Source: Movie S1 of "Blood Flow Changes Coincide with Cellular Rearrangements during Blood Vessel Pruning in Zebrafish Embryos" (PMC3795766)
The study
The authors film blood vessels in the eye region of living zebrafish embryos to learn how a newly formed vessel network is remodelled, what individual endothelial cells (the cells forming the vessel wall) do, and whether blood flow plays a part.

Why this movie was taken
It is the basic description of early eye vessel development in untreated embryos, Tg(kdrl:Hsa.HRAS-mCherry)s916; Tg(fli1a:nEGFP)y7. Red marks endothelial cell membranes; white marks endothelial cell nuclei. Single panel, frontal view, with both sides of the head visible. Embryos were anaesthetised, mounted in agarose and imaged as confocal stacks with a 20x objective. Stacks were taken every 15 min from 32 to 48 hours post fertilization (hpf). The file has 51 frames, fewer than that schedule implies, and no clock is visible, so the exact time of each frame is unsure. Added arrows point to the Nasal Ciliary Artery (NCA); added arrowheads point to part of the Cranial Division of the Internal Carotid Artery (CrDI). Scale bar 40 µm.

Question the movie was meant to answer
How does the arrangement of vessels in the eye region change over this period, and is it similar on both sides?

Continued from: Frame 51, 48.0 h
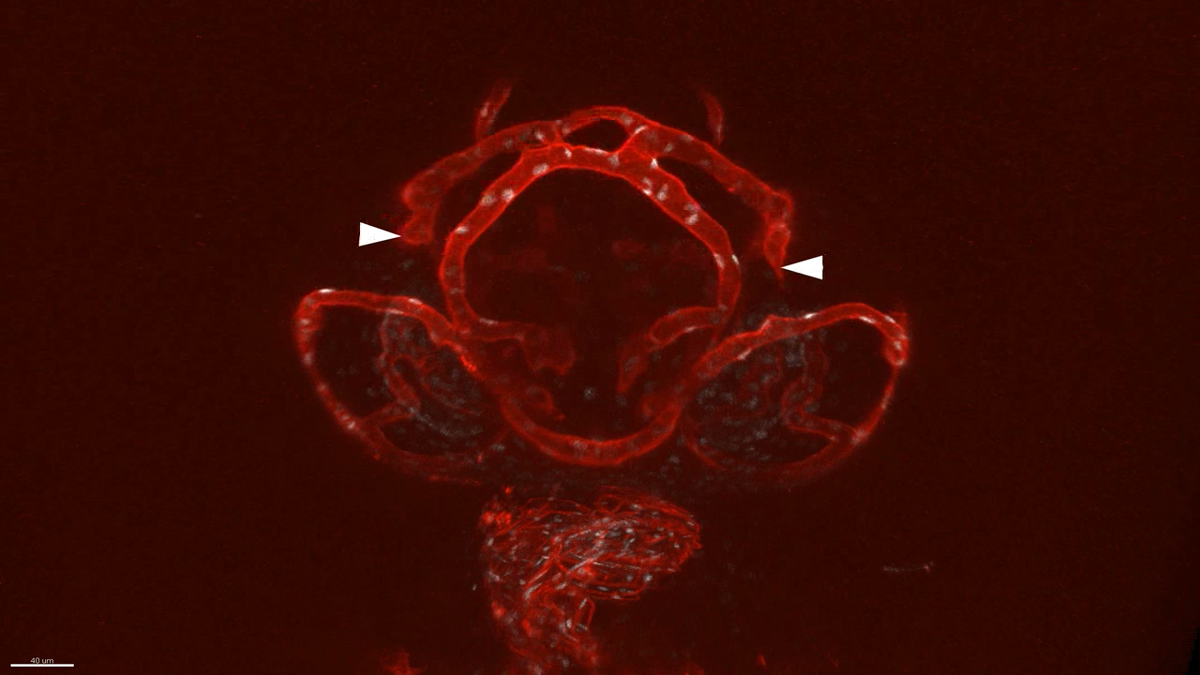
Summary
Endothelial cells first add connections to the early eye network, then remove one on each side while adding another around each eye. At 32.0 h, each NCA was a medially directed branch from a thin dorsal limb, probably the dorsal ciliary vein. On the leading side a fine process already touched the CrDI and a second strand joined by about 33.3 h; on the other side, filopodia from both partners met, a continuous strand linked them by 33.6 h and a broad attachment formed by 34.9 h. By 37.8 h both NCAs looked like two-walled tubes, suggesting lumen opening. A ventral arc spanned the midline by 36.8 h, through fusion or entry into the imaged volume, and later showed two walls.

The CrDI segment dorsal to each NCA junction then narrowed (40.0 h), thinned to a slender strand (42.2 h) and broke, by 43.5 h on the leading side and about 46.7 h on the other. The lateral end of each NCA meanwhile joined a vessel rising from below the eye, at about 44.2 h and 47.0 h. The NCAs and ventral CrDI stayed open-looking throughout. The order suggests that the new NCA route takes over flow and its parallel segment collapses, with cells probably withdrawing into neighbouring vessels. Flow is unlabelled here, and only one nucleus could be followed leaving a segment. Times are approximate.

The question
The network changes from one in which the CrDI runs continuously to the dorsal vessels into one in which the ventral CrDI continues through the NCA into a vessel around the front of the eye, with the dorsal segment lost. Both sides follow the same sequence, offset by one to three hours. The movie answers this clearly for layout in this embryo: 32.0 h shows NCAs before full connection, 35.8 h both joined, 40.0 h both CrDI segments narrowing, 44.5 h one broken and one eye arc closed, and 48.0 h both CrDIs interrupted and both arcs closed, though an unresolvably thin last process on the late side cannot be excluded. It does not itself show whether flow drives pruning, or how consistent the offset is between embryos. Companion recordings from the same study support a link: with blood cells labelled, flow starts in the NCA before it weakens in the CrDI, and after NCA ablation the CrDI is not pruned.

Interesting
1. The side whose NCA connected first also lost its CrDI segment first and closed its eye arc first. NCA connection may start the countdown to pruning, or that side may simply be developmentally ahead; the lead in arc closure favours a general head start. In other work the superficial eye vessels form without flow (PMC4406013), so the arc could serve as an internal clock. Test: delay one NCA and ask whether CrDI loss, but not arc closure, is delayed on that side.

2. The late NCA attached to the CrDI at two neighbouring points, and the upper strand thinned and vanished by about 41.3 h. A small pruning event may thus tidy the fusion site before the large one. Confidence is moderate, because an arrowhead partly covers the strand. Test: label endothelial junctions at the contact and image without overlays.

3. The CrDI thins beside a rounded dorsal bulge before separating, and on the late side the basal nucleus moves about 8 µm ventrally into the NCA junction. Collapse followed by cell withdrawal in both directions is likely. Bright bodies later appear in the leading gap, but similar bodies occur elsewhere, so death of some cells or macrophage clearance is only possible. Test: photoconvert segment cells, with caspase and macrophage reporters.

